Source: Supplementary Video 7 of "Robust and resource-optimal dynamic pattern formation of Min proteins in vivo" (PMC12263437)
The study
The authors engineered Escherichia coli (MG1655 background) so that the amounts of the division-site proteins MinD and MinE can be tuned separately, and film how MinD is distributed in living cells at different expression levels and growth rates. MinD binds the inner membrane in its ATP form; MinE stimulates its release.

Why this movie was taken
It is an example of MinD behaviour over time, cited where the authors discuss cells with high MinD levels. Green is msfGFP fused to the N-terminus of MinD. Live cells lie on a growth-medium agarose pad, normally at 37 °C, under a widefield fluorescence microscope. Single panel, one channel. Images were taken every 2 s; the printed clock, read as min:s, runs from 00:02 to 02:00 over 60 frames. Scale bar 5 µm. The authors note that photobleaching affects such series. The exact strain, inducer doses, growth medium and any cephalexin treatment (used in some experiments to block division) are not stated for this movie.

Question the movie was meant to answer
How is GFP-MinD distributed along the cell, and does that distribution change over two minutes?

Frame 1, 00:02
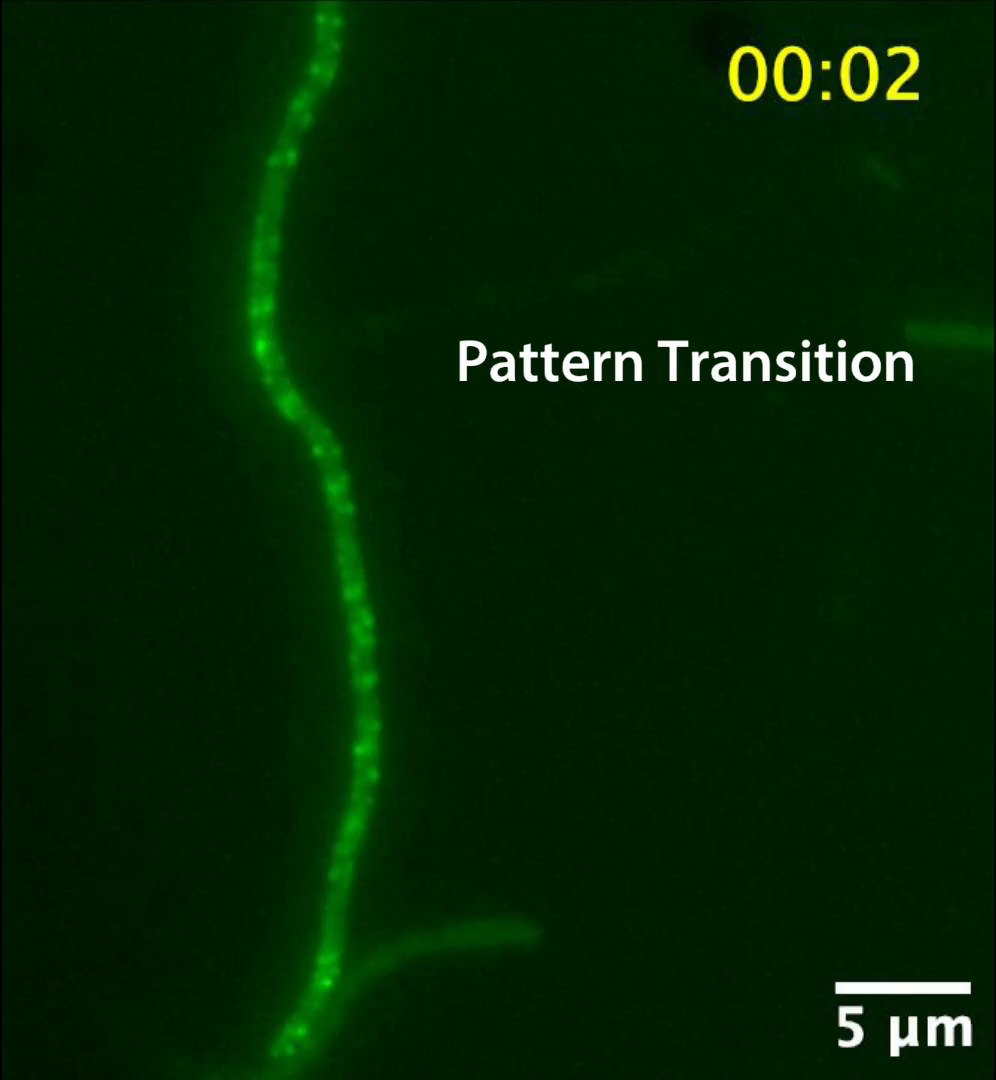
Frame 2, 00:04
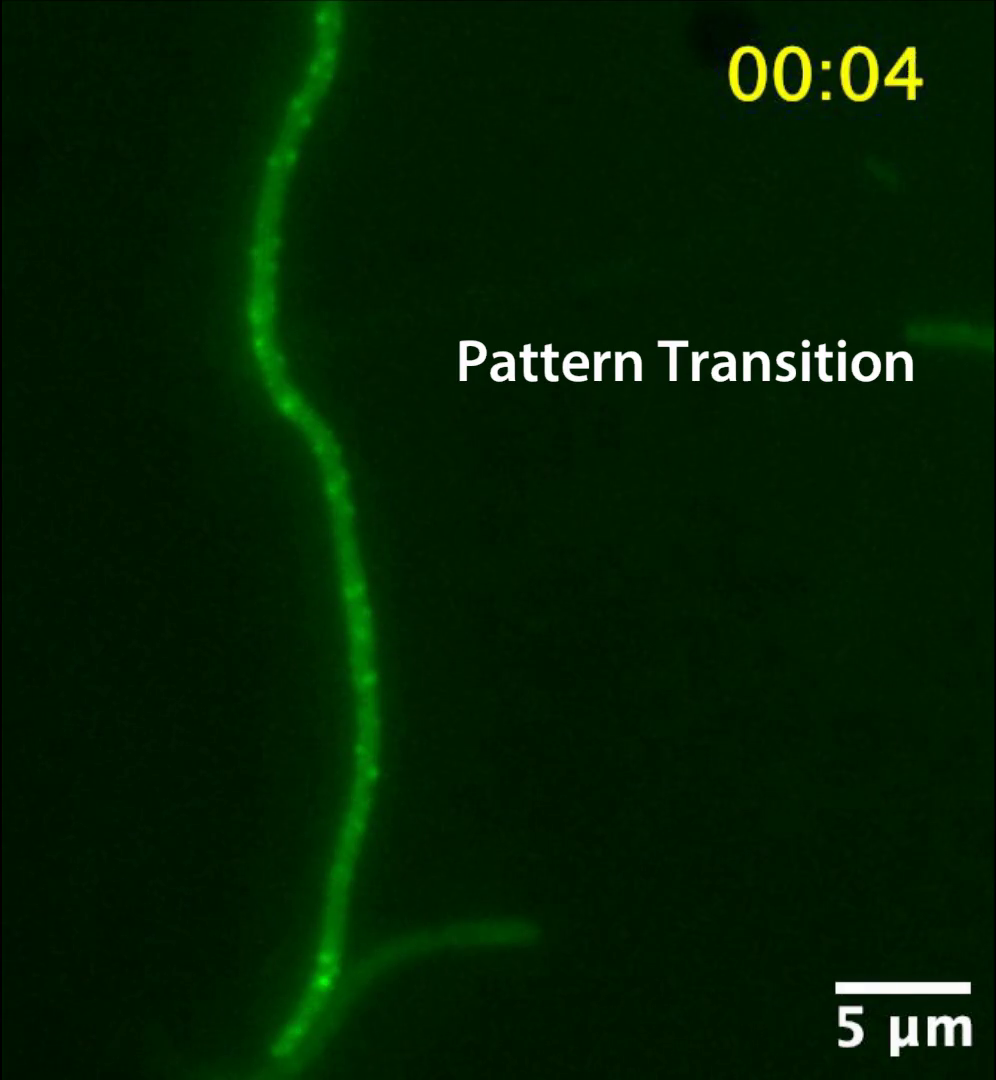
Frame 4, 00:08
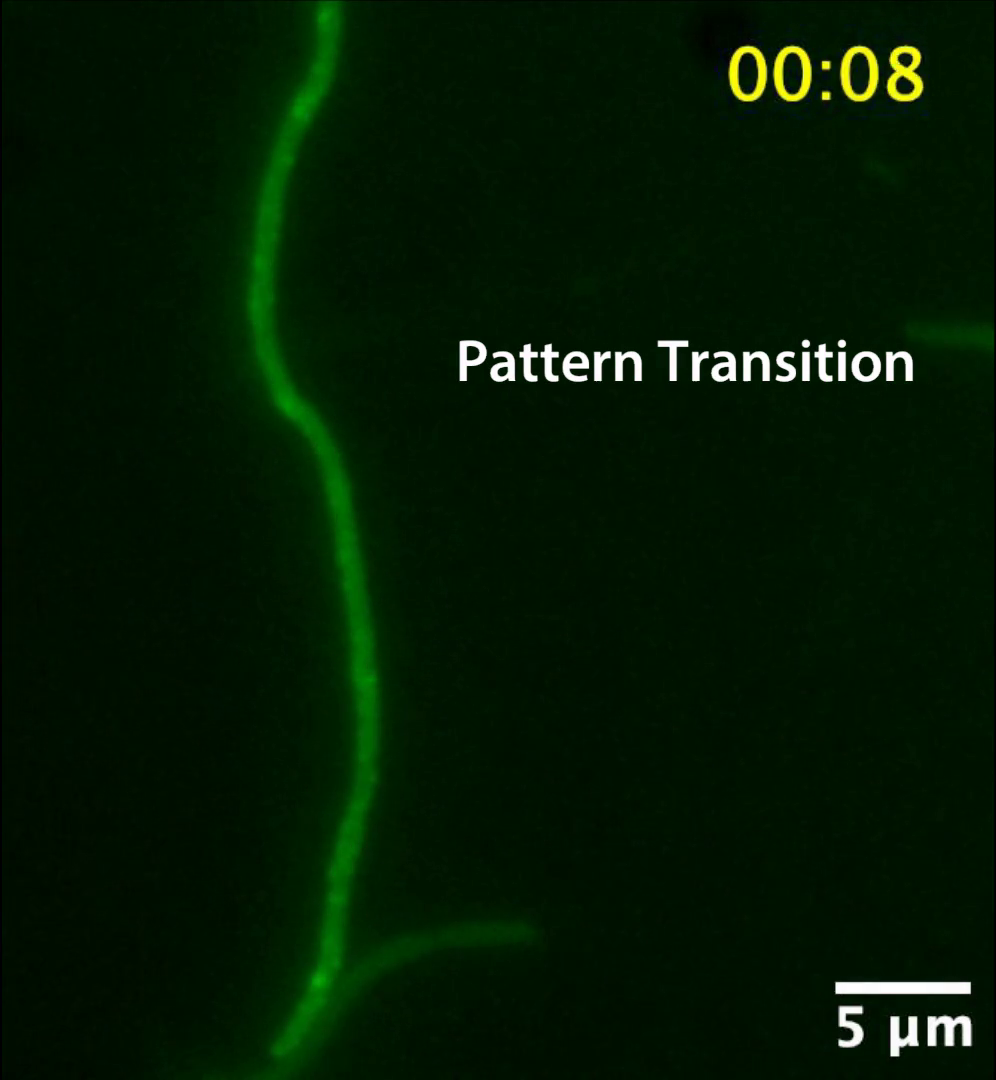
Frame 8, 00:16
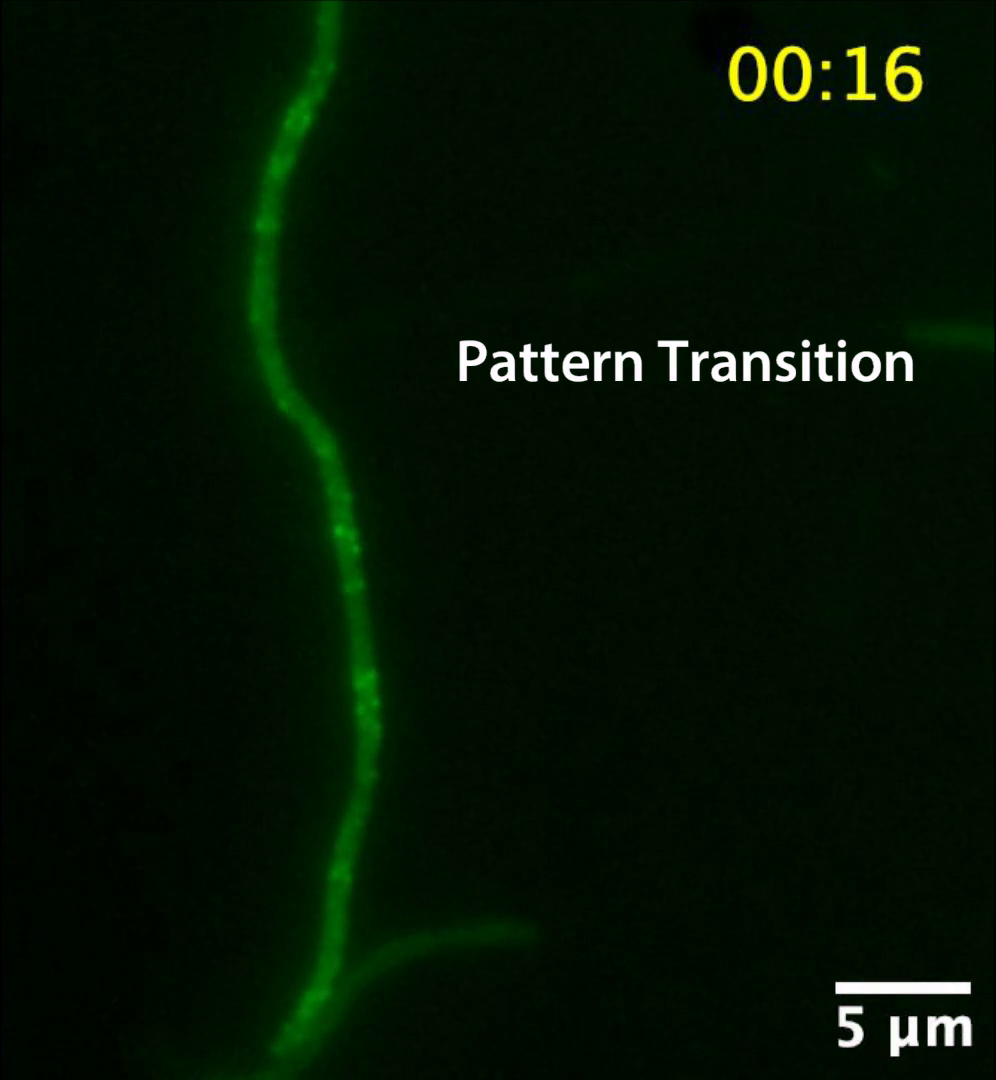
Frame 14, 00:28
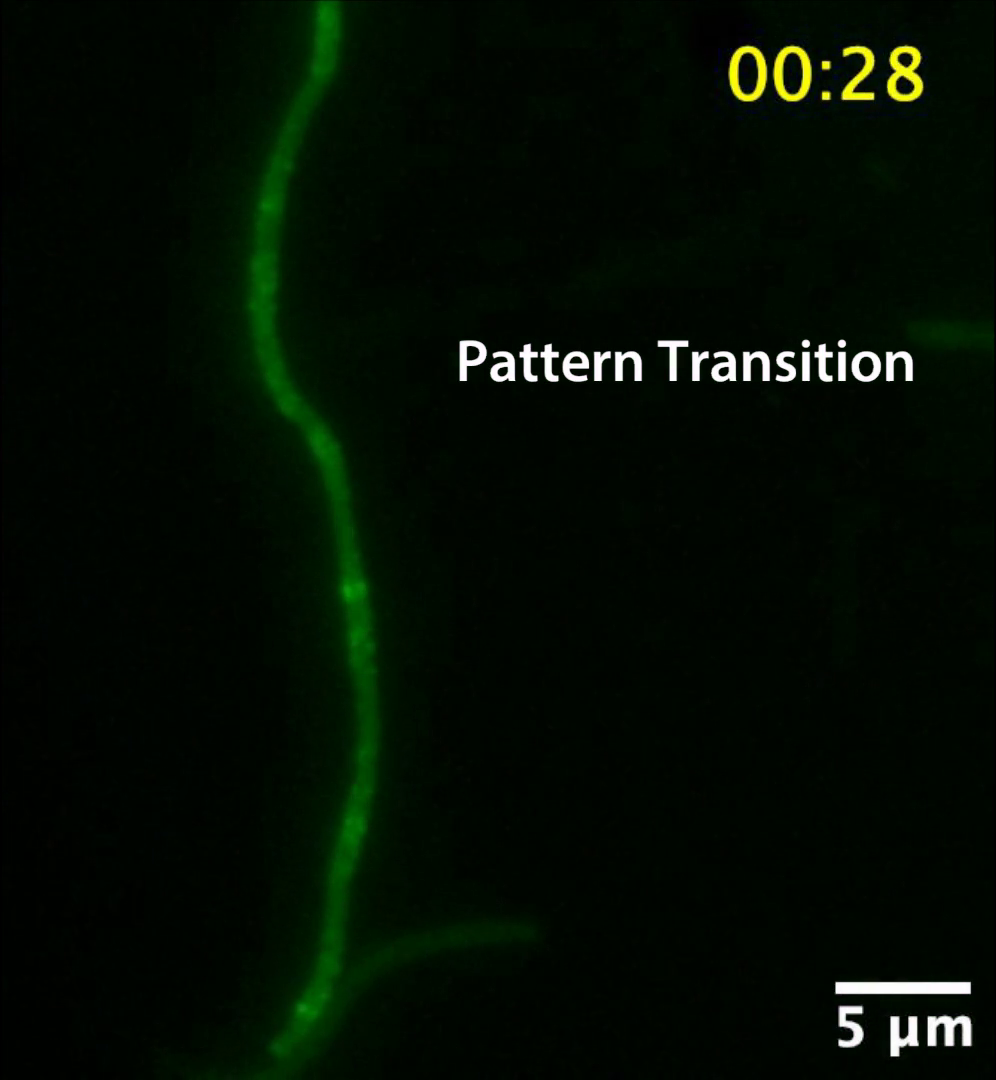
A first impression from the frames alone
MinD clusters along more than 40 µm dissolve together in about 6 s, as illumination begins. Seen: the filament starts with dense submicron MinD clusters everywhere. It is smoother at 00:04 and almost even at 00:08, with no front. The background outside the cell also falls strongly in these frames, so light exposure, or the display response to it, is in a transient when the clusters vanish. The filament does not obviously broaden. Inference: cytoplasmic diffusion is too slow to carry a signal along the whole cell in this time, so either every patch met the same perturbation (blue-light stress, a membrane-potential or ATP change, altered MinD-MinE affinity) or the patches were already in phase. MinD membrane targeting is known from other work to depend on membrane potential, which makes a depolarisation pulse testable. The 'pattern transition' might then partly be a response to being imaged.

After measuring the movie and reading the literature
MinD clusters fade cell-wide as filming starts
In one very long bacterium (1 of 1 in this state), clusters of the division protein MinD fade together along about 39 µm within about 6 seconds of the start of the recording and then reappear in different places as moving patterns; whether the imaging light causes this was not tested.

The cause is untested: no delayed onset, dark pause, dose series, focus marker or second cell exists in these files, and the one available comparison goes against a general light effect, since 0 of 4 comparable movies lose cluster contrast at onset.

What is seen, in 1 cell and 1 event, is that MinD clusters fade together at the start. Along 39 µm, small-scale contrast falls from 0.112 to 0.047 between 00:02 and 00:08 (second trace). It falls by more than a quarter in 7 of 7 segments in the first 4 s, and no later part of the movie matches this. The loss is not uniform in rate, and a fast gradient along the cell is not excluded. Clusters fade in place, about half of the peaks remaining; contrast then rebounds over 4-10 s at different sites, with moving domains. The first reader did not mention the rebound, and it occurs under the same light.

Simple optics do not explain it well. Blur sufficient to erase the clusters would widen the cell from 27 to about 36 px, yet it narrows to 24.7 px, without lateral drift. Bleaching cannot lower and then raise a normalised contrast, and the static-patch movie stays at 0.31. Against this, the dim neighbour narrows too between frames 1 and 2, so a small z shift remains possible, and the narrowing is weak evidence that MinD left the membrane.

The paper calls this movie a switch from no pattern to a pattern, and says that spots at high MinD can turn into moving patterns. Retrieved passages and Figs. 2 and 3 do not describe the near-smooth, cell-wide opening. SI figure pages were searched by text only.

Diffusion cannot carry a signal across the cell in 6 s, so the cell was perturbed everywhere or was already in step (inference). Filming onset coincides, and excitation light slows GFP-MinD oscillation with cumulative dose. But the movie was selected for its transition and its exposure history is unknown. A spontaneous switch is at least as likely as a light trigger.

Depolarisation is the weakest suggestion: an ionophore leaves MinD in foci, and reported E. coli voltage responses to blue light take minutes and hyperpolarise.

This is a real, apparently unreported detail of a reported transition in one cell. A delayed light onset, a dark pause with a second pulse and a membrane marker would decide its cause.

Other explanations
1. Spontaneous, internally timed transition, cell already nearly in step (about 0.45). For: the paper says such transitions occur occasionally at high MinD and aggregates can turn into moving patterns; the other movies do not respond at onset. Against: comparable whole-cell synchrony does not recur in this movie.
2. Handling before filming: temperature, oxygen, stage move (about 0.1). Not testable here.
3. Focus settling (about 0.1). For: the neighbour narrows in frame 1-2, and a z shift from lower membrane to mid-cell would hide clusters without much widening. Against: no widening, no drift, new cluster positions, moving domains afterwards.
4. Bleaching, display or codec smoothing (under 0.05). Against: normalised contrast rebounds as fluorescence falls; Video 8 is flat under a smaller pad transient.
5. Light-driven depolarisation, the first reader's example (under 0.1). Against: an ionophore leaves MinD in foci throughout the cell; E. coli responses to blue light are hyperpolarising, with latencies of minutes.

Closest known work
Nearest: PMC12263437 (source, opened): same movie, reports the switch from static spots to a pattern. Left as new: that it opens, in this one cell, with a near-synchronous fall in cluster contrast over 39 µm in about 6 s, a nearly smooth state, and clusters returning elsewhere.
PMC2749335 (opened): 450-490 nm light lengthens the GFP-MinD period with cumulative dose (about 10 s after 25 s), possibly via HEPES. Same: excitation light alters Min dynamics. Differs: slow, cumulative, no cluster dissolution.
PMC3793866 (opened): indole, an ionophore, stops MinD oscillation and leaves foci. Differs: opposite direction, no light.
PMC11928028 (opened): blue light triggers membrane-potential spikes in E. coli after minutes. Differs: no Min, too slow.
PMC7193368 (opened): blue/violet imaging arrests growth. Differs: no Min, longer doses.

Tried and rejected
A 2D mask-based contrast measure missed the visible drop in the main movie, failed its positive control and was replaced by axis-traced contrast. The far-right faint cell was too dim to fit as a focus reference. Width as a proxy for membrane release: no later covariation (r = -0.01). A moving front: not resolved at 2 s, weak trend r = -0.49. Searches for light-triggered Min resets or global Min pulsing found no match; these cover open papers' titles and abstracts only.

